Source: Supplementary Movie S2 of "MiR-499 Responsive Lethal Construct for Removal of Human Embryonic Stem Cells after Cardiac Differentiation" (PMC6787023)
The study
The authors design a synthetic mRNA, mBax_499, encoding a mutant (S184del) form of the Bax protein, with three miR-499 target sites in its 3'UTR. miR-499 is made in cardiac and skeletal muscle cells and is essentially undetectable in undifferentiated human embryonic stem cells (hESCs). They test what the mRNA does in hESCs and in cultures differentiated towards cardiomyocytes.

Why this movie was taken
It is part of the first test of the construct, in undifferentiated hESCs (the paper uses the H9 line) grown as feeder-free monolayers on Matrigel and transfected with mBax_499 mRNA. In the related experiment the dose was 2 pg per cell and cultures were followed for 24 h; it is not stated that the movie covers this whole period. A text card opens the file, then a single panel of transmitted-light images follows, in grey, with no fluorescent marker. Frame interval, total time and scale are not given. No untreated control is mentioned for this movie.

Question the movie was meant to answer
How do the shape, attachment and behaviour of undifferentiated hESCs change, if at all, over time after transfection with this mRNA?

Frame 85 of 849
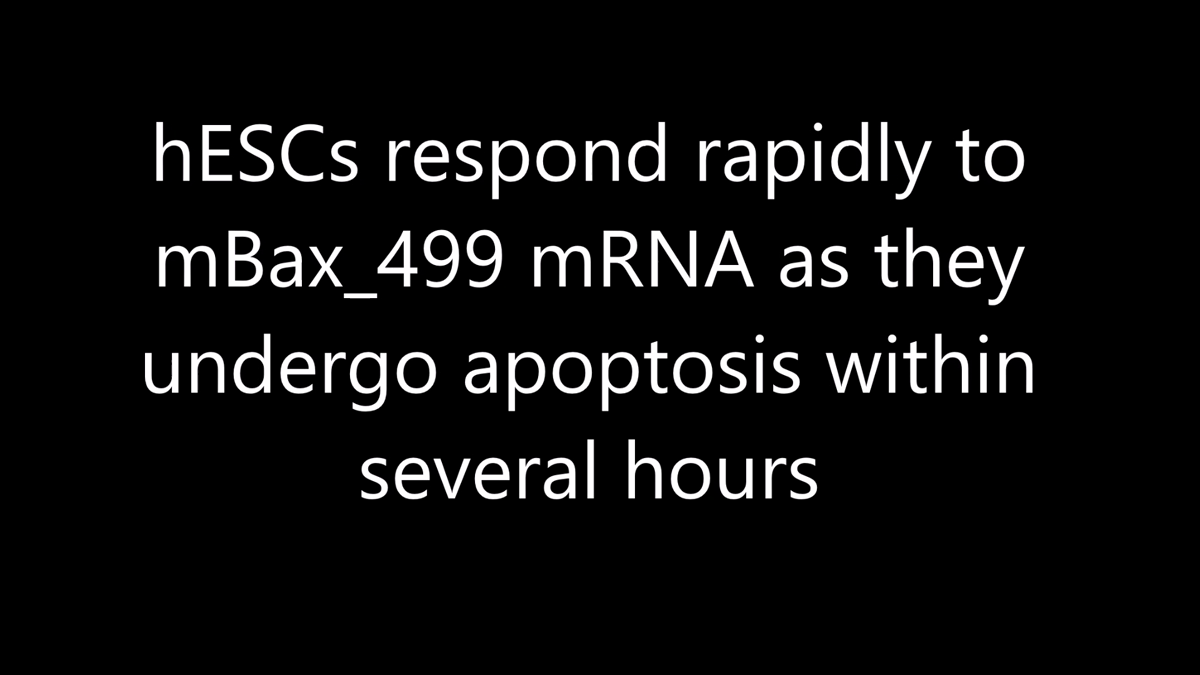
Undifferentiated hESCs grow as an epithelial-like sheet, held together by E-cadherin junctions and anchored through integrins to the laminin-rich Matrigel. In healthy cells generally, Bax is mostly kept inactive in the cytosol, with its C-terminal helix tucked away. Ser184 lies in that helix, and from other work its deletion drives Bax to the mitochondria. There Bax can oligomerise and permeabilise the outer membrane, releasing cytochrome c, which activates caspase-9 and then caspases-3 and -7. Pluripotent cells are known to sit close to this threshold.

The transfected mRNA needs no nuclear entry, so ribosomes can translate it soon after it reaches the cytosol. In cardiomyocytes, miR-499 should silence it through the 3'UTR sites; hESCs essentially lack miR-499, so nothing should hold back mutant Bax. The experiment asks whether they then lose spreading, adhesion and viability. Caspase cleavage of ROCK1 and adhesion proteins would predict contraction, blebbing and detachment.

The cells' present state is unknown, because this frame is only a text card. Its statement that hESCs undergo apoptosis within several hours is the authors' conclusion, to be tested against the images. Without a marker or untreated control, transfection toxicity or RNA sensing could also contribute to any death.

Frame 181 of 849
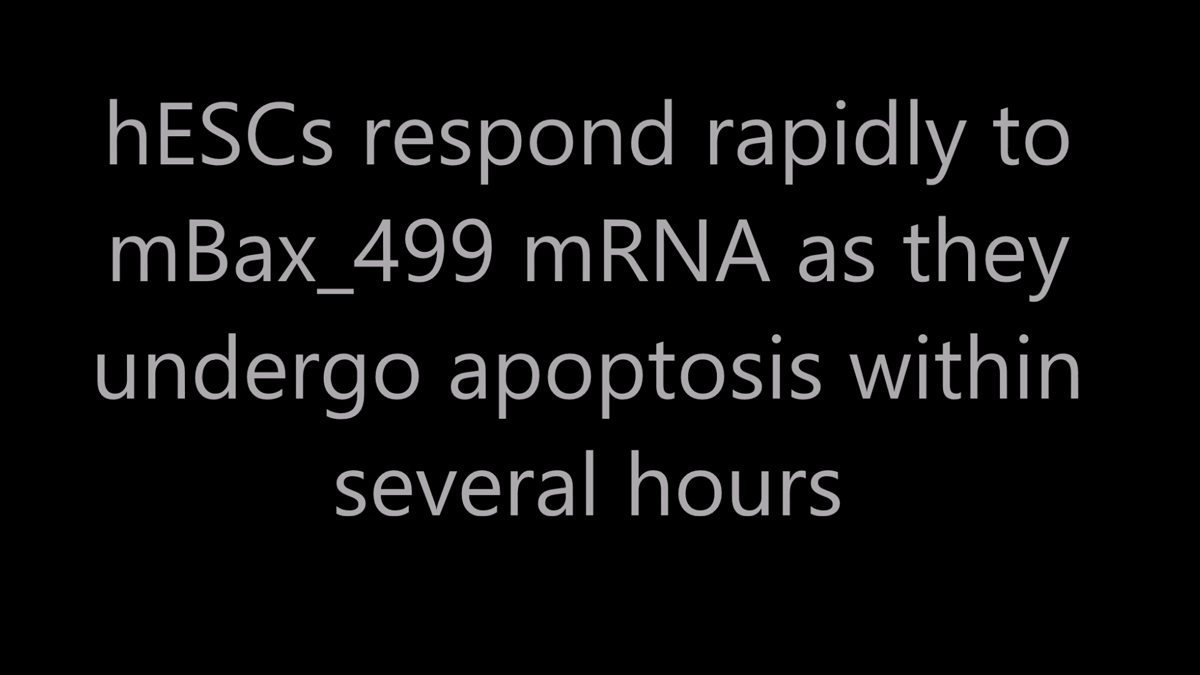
The hESCs have still not been shown: the title card is only fading out, so this stretch says nothing about their shape, attachment or survival, and its length should not be counted as time after transfection.

The first cell image may not show an untouched baseline, because the delay between transfection and the start of imaging is not given, and the cells could already contain some mutant Bax. A still-spread, cohesive sheet at that point would fit cells that have not yet permeabilised their mitochondria. In other cell types, the wait before permeabilisation varies widely from cell to cell, while the collapse that follows is quick, so Bax-driven death would probably appear as scattered, abrupt shrinkage and blebbing. Rounding alone would not be enough, since dividing hESCs also round up, then split and respread.

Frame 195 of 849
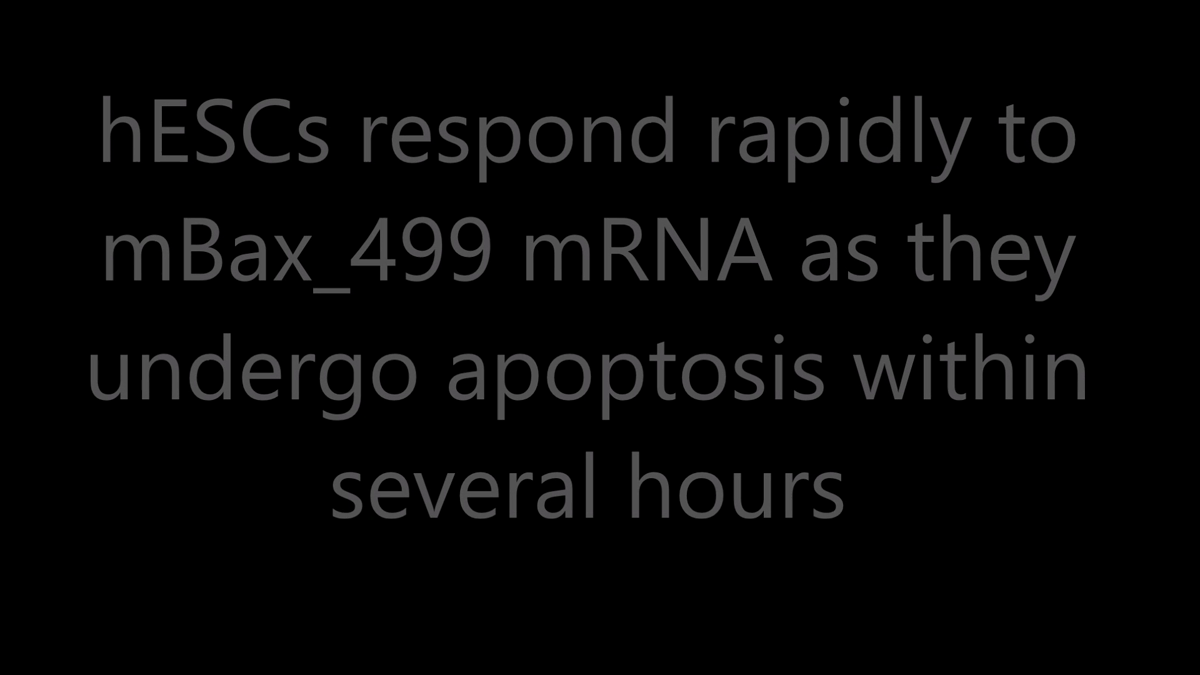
The hESCs are still out of view behind the fading text card, so nothing can yet be said about their shape, attachment or survival, and the interval neither supports nor weakens the apoptosis claim.

One point refines the earlier account of Bax. Other work found that some undifferentiated hESC lines hold a pool of already active Bax at the Golgi, which moves to mitochondria after DNA damage. If the cells here do the same, mutant Bax would probably add to a system already primed to die, shortening the wait before collapse.

Blebbing will also need care when the cells appear. hESCs that lose E-cadherin contacts are known to bleb through ROCK-driven actomyosin contraction, without first needing caspases. A cell that loses its neighbours could therefore bleb as a secondary effect, so shrinkage and fragmentation that starts in cells still joined to the sheet would point more strongly to Bax.

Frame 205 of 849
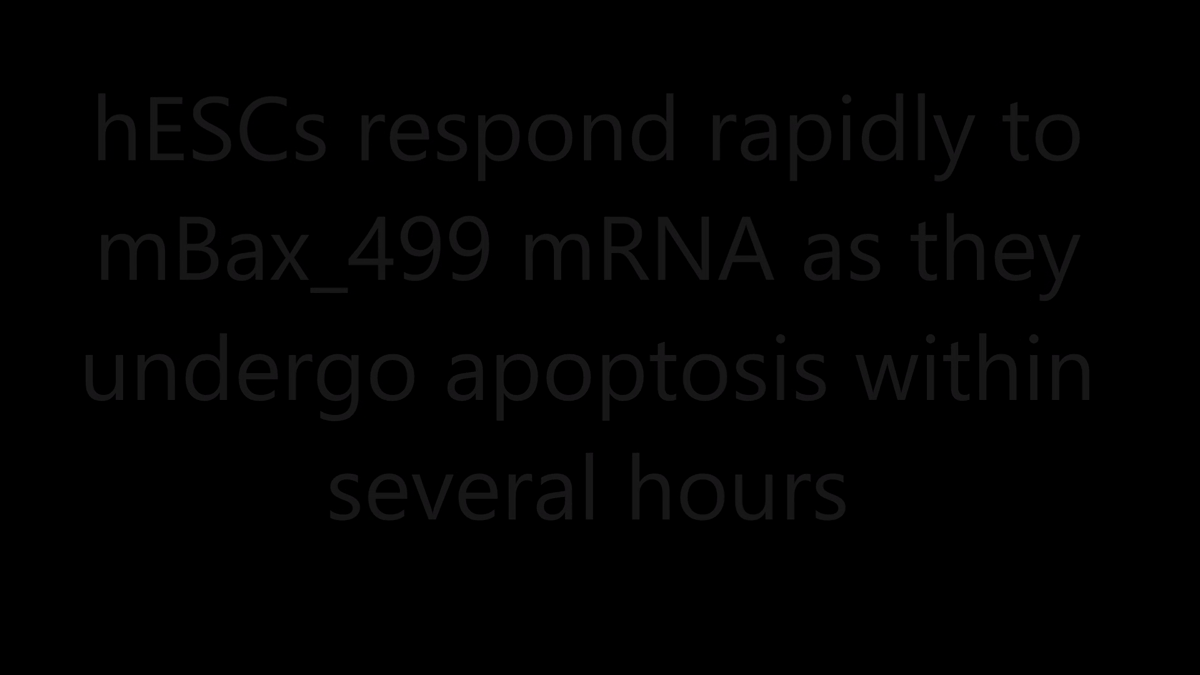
The hESCs are still not visible, because the text card has only dimmed further. This interval therefore shows nothing about their spreading, their junctions or their survival, and the apoptosis claim is neither supported nor weakened.

When the cells do appear, permanence will matter as much as shape. From other work, cells whose mitochondria have been widely permeabilised seldom recover, so Bax-driven death should leave shrunken bodies that never respread and gaps in the sheet that grow. Stress from the transfection could instead cause a partial retraction that reverses, though severe toxicity could also kill cells, so shape alone would not settle the cause.

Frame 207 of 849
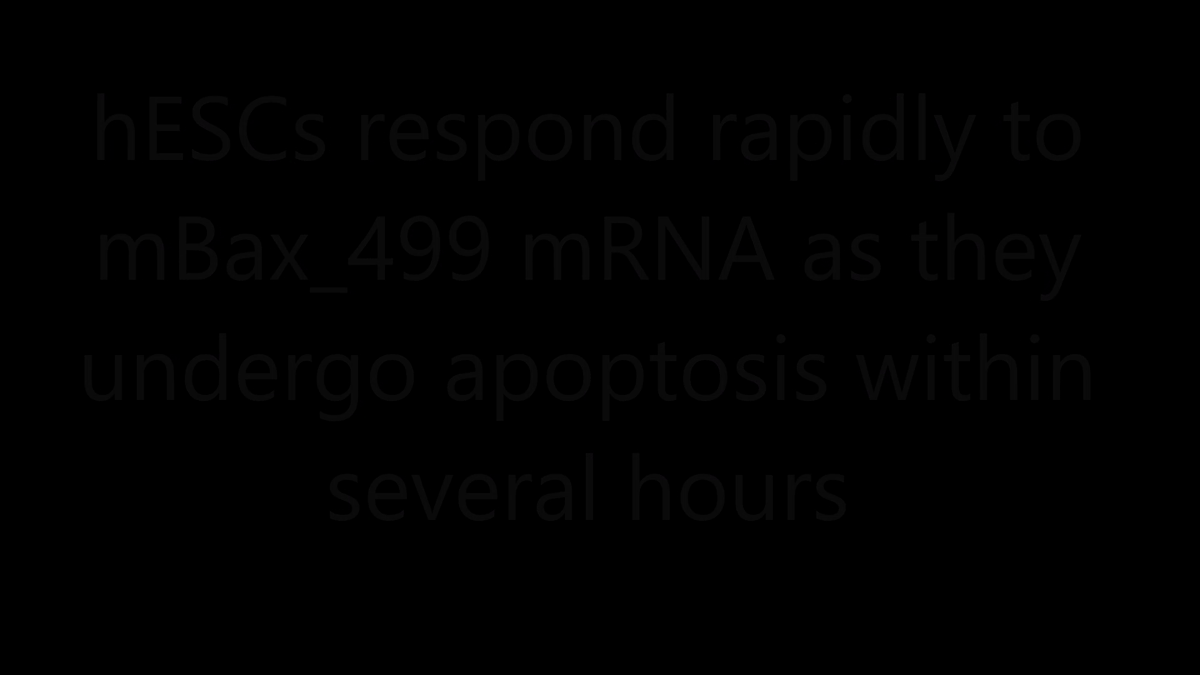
The hESCs are still out of view, as the text card has only faded further and no cells show even when the frame is brightened. The interval says nothing about their shape, attachment or survival, so the apoptosis claim remains untested.

One consideration can be added to the expected spread in timing. Lipid-delivered mRNA must first escape from endosomes, and in other cell types both the onset of translation and the amount of protein made differ between neighbours. If that holds here, hESCs that received more mRNA would probably build up mutant Bax sooner and collapse first, while poorly transfected cells might stay spread for longer or survive. Survivors would therefore not by themselves show that hESCs resist mutant Bax, because without a marker a resistant cell cannot be told from one that took up little mRNA.

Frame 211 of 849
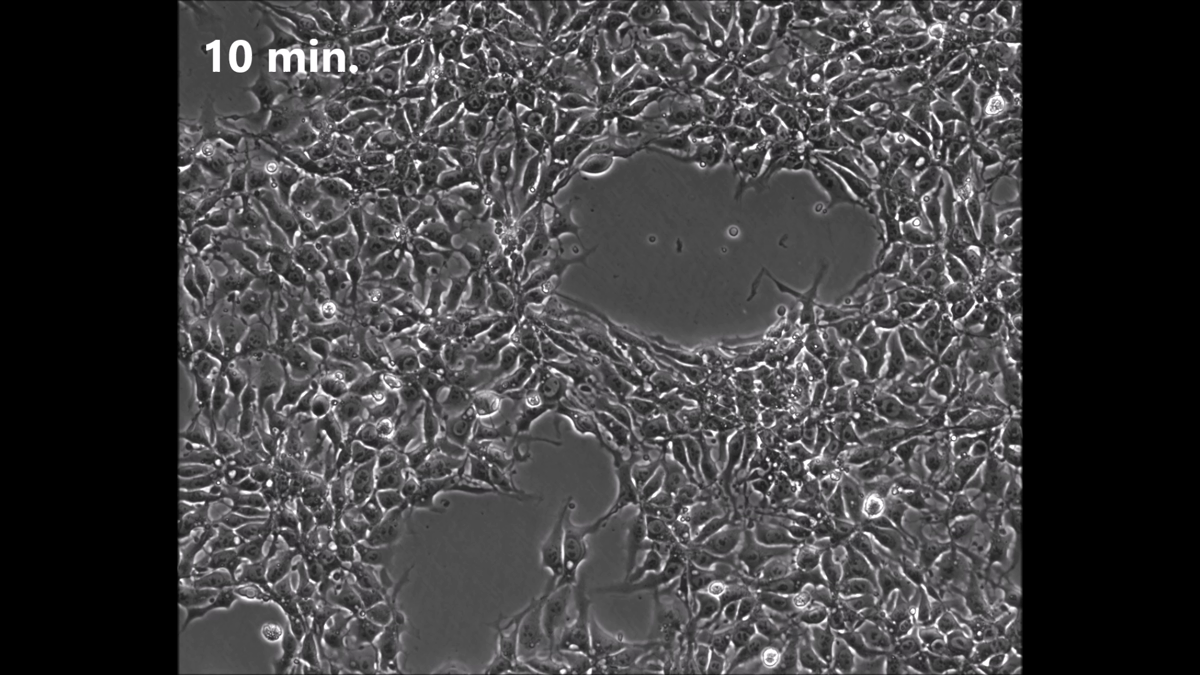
The hESCs are now visible, and in the first image, labelled 10 min, most are alive-looking: spread, attached to the Matrigel, with flat bodies and distinct nuclei and nucleoli. The label may read late for this image, because a second time point with the same label replaces it almost at once. Whether the clock starts at transfection is not stated. If it does, little mutant Bax should have accumulated, since mRNA in other cells needs time to escape endosomes and be translated, and this would be close to a baseline.

My earlier picture of a tight epithelial-like sheet needs loosening. Many cells are angular or spindle-shaped, with bright clefts between them and thin processes, so contacts look incomplete; recent single-cell plating or handling could explain this. Cell-free areas already exist, bordered by cells stretched along their edges, so only new or widening gaps can count as a response.

The few rounded, refractile cells and small debris are present from the start. The rounded cells could be dividing or dying, and this single view cannot tell which.

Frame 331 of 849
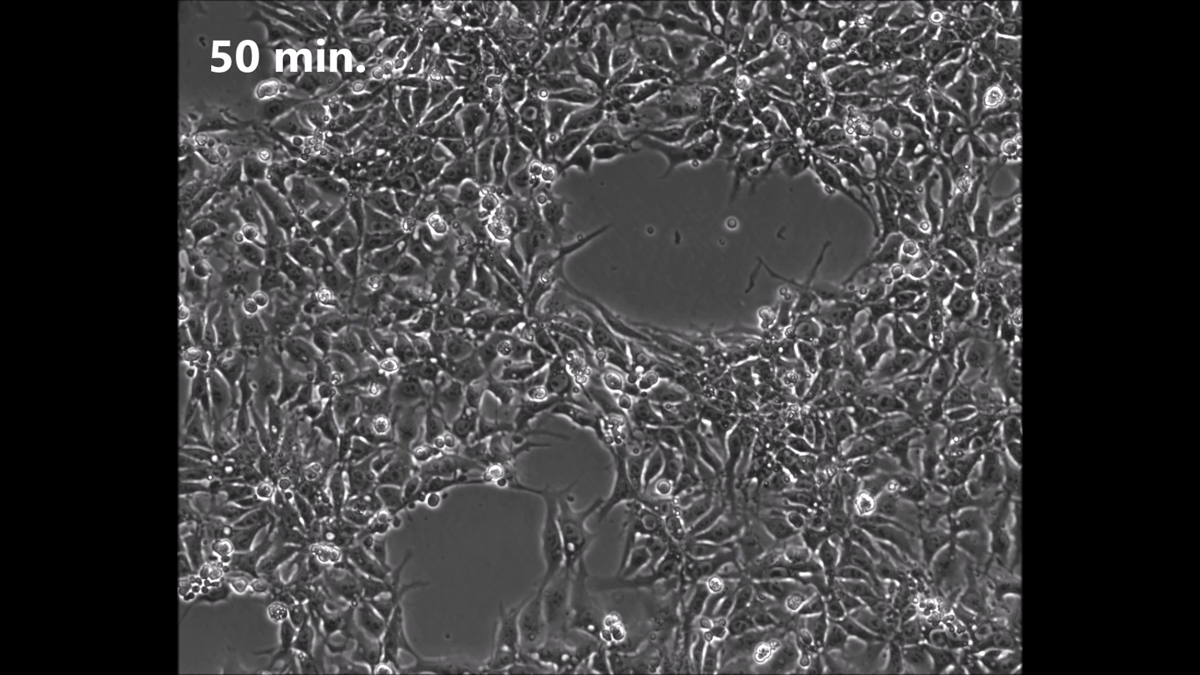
A minority of the hESCs are now collapsing one by one, in the pattern expected of apoptosis. The first signs come early: by 20 min a few cells along the gap edges and within the sheet carry small round bulges, by 30 min some of these are clusters of bubble-like lobes, and by 50 min scattered cells have retracted into bright, often lobed bodies. Such lobing fits blebbing rather than mitosis, which would give smooth spheres or paired daughters. Underneath, caspase-cleaved ROCK1 is probably driving actomyosin contraction, though hESCs can also bleb through myosin without caspase activation. Several collapses start among spread neighbours, so isolation alone does not explain them.

Most hESCs remain flat and attached. The existing gaps have not widened, and border cells still extend processes, closing the opening between the two lower gaps. The affected cells have rounded but mostly stayed in place.

The staggered onset fits uneven mRNA uptake or different thresholds. Collapse this early on the clock makes a true baseline doubtful: in another lipid-delivered mRNA system, reporter protein appeared after a delay that varied widely between cells (PMC4169511). If mutant Bax is responsible, the clock probably started some time after transfection. Transfection toxicity remains possible.

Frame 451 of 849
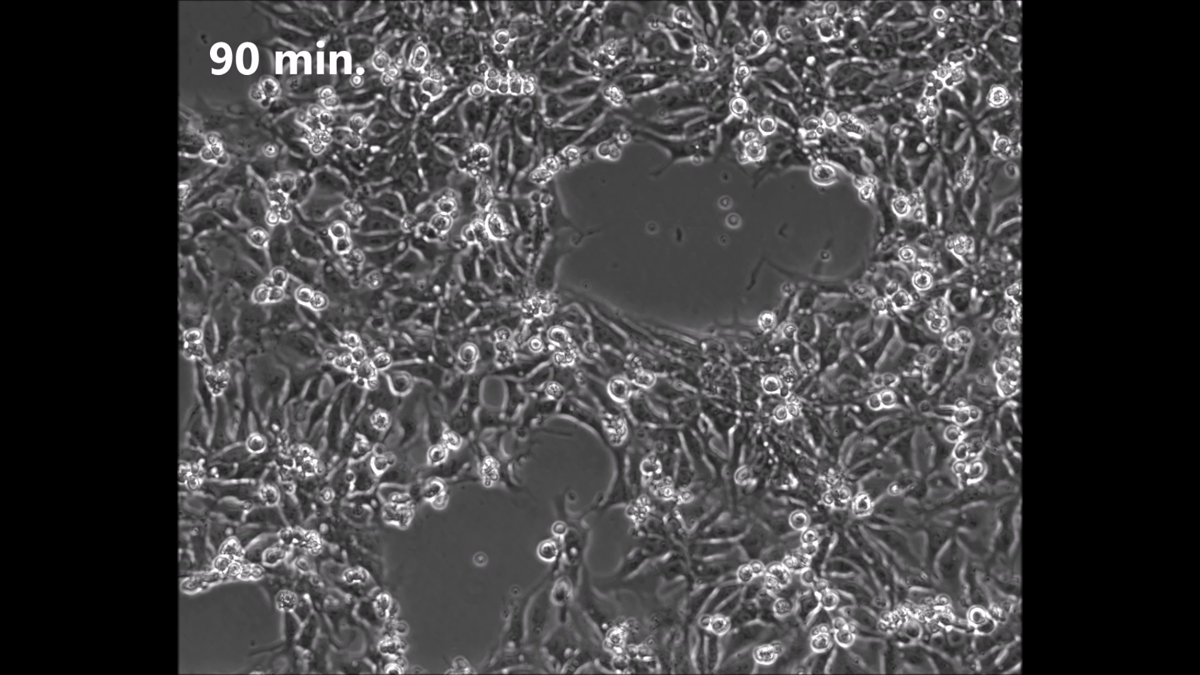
Apoptosis-like collapse has spread from a minority to many hESCs across the sheet, though flat, attached cells still lie between them. New cells round and bleb at each time point, and the lobed bodies that can be followed stay collapsed for up to 40 min without respreading. That persistence fits irreversible mitochondrial permeabilisation better than mitosis or a passing transfection stress, but does not exclude lethal toxicity.

The sheet is now losing integrity. Border cells have withdrawn processes from the large gap, the thin bridge between the lower gaps has been lost, and a small opening inside the sheet has enlarged. Remaining cells often look narrower, perhaps because neighbours have let go or their own contraction has begun. Most dying cells remain in place, so adhesion is probably weakened rather than gone; a few free bodies appear over gaps.

Collapsed cells increasingly sit in groups, possibly sisters with similar mRNA doses or Bax thresholds, or cells destabilised by neighbours' retraction.

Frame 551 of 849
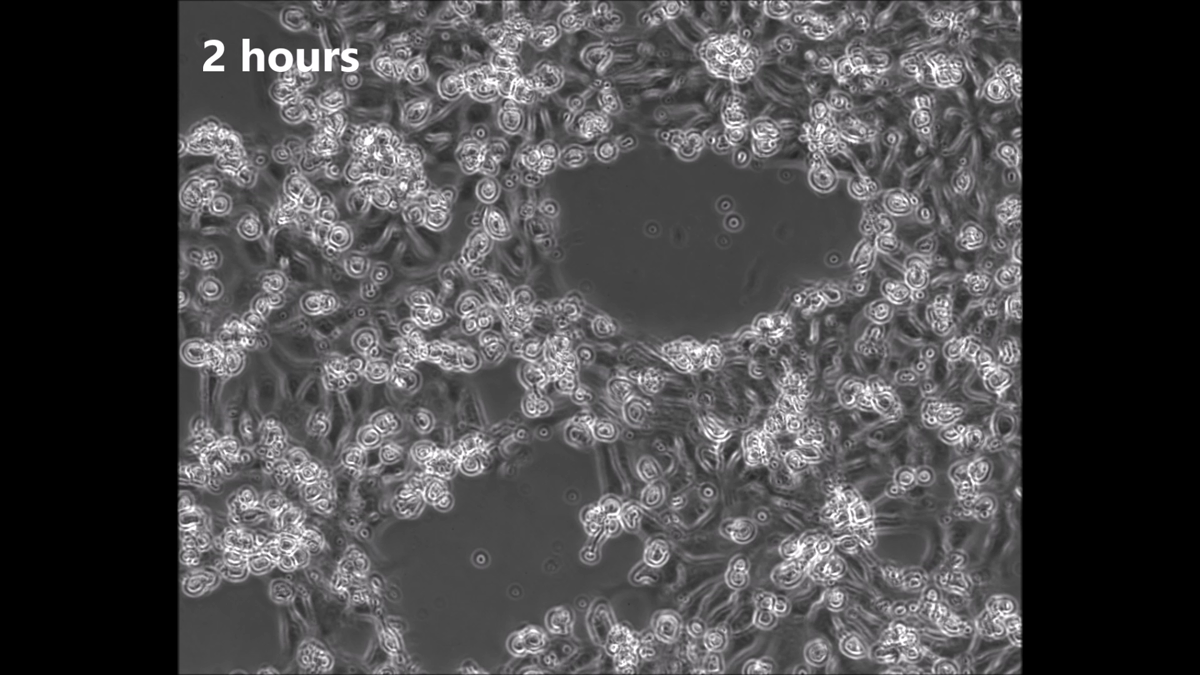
Collapse has now reached roughly half of the hESCs, and the sheet is starting to pull apart into knots of dying cells, while many elongated cells still lie between them. Rounding advances by similar steps from one image to the next, with no clear jump. Whether it speeds up in real time cannot be judged, because several unlabelled images lie between 100 min and the first labelled 2 hours, more than a steady 10 min spacing allows. Scattered lobed bodies gather into multicellular clumps while the cells between them thin to strands, so cell-cell contacts are probably outlasting grip on the Matrigel, and contraction drags neighbours together. Each loss could also unload neighbouring junctions.

Border cells are failing too: the stretched cells below the large gap bead into lobed clusters, and those around the lower gaps retract, merging these openings. The large gap, though, hardly widens, since most dying cells collapse in place. A small body over the lower gap has kept its position since about 80 min, so it has probably settled and stuck to the Matrigel.

Focus shifts at the 2 h label and softens flat cells, so their number is uncertain. Lethal transfection toxicity remains possible.

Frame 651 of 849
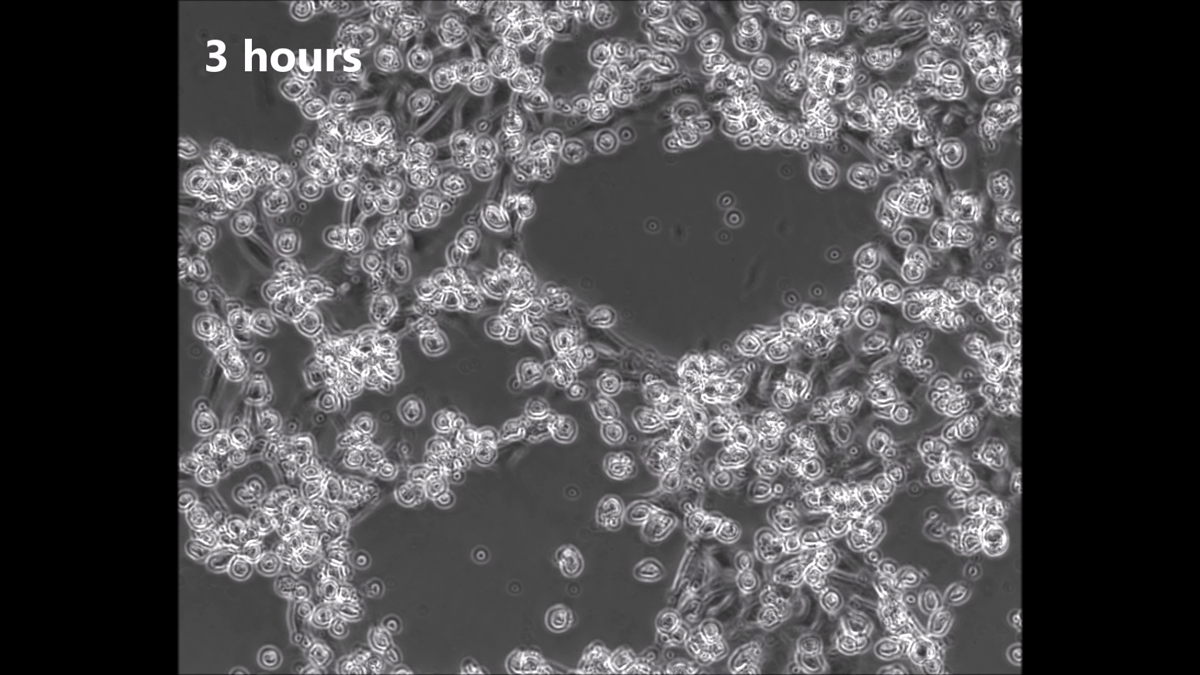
The hESC sheet is now breaking into a network of rounded-cell clumps joined by thin strands, with few flat cells left. Dying cells are no longer simply collapsing in place: on one side of the sheet, clumps tighten and bare Matrigel opens between them, while on the opposite side a small opening expands until the taut strand beside it gives way and its cells bunch up. Residual actomyosin tension is probably peeling weakly anchored cells loose, while surviving contacts hold the clumps together. A cluster in the lower gap instead breaks apart, leaving isolated cells behind.

The large gap, which I said hardly widened, has now extended as its border retracts. Elongated cells persist between clumps, either late responders or cells stretched by their neighbours.

Most bodies stay refractile, suggesting membranes have not yet widely ruptured, which fits apoptosis better than early lytic necrosis. Without a control, this still cannot assign the death specifically to mutant Bax.

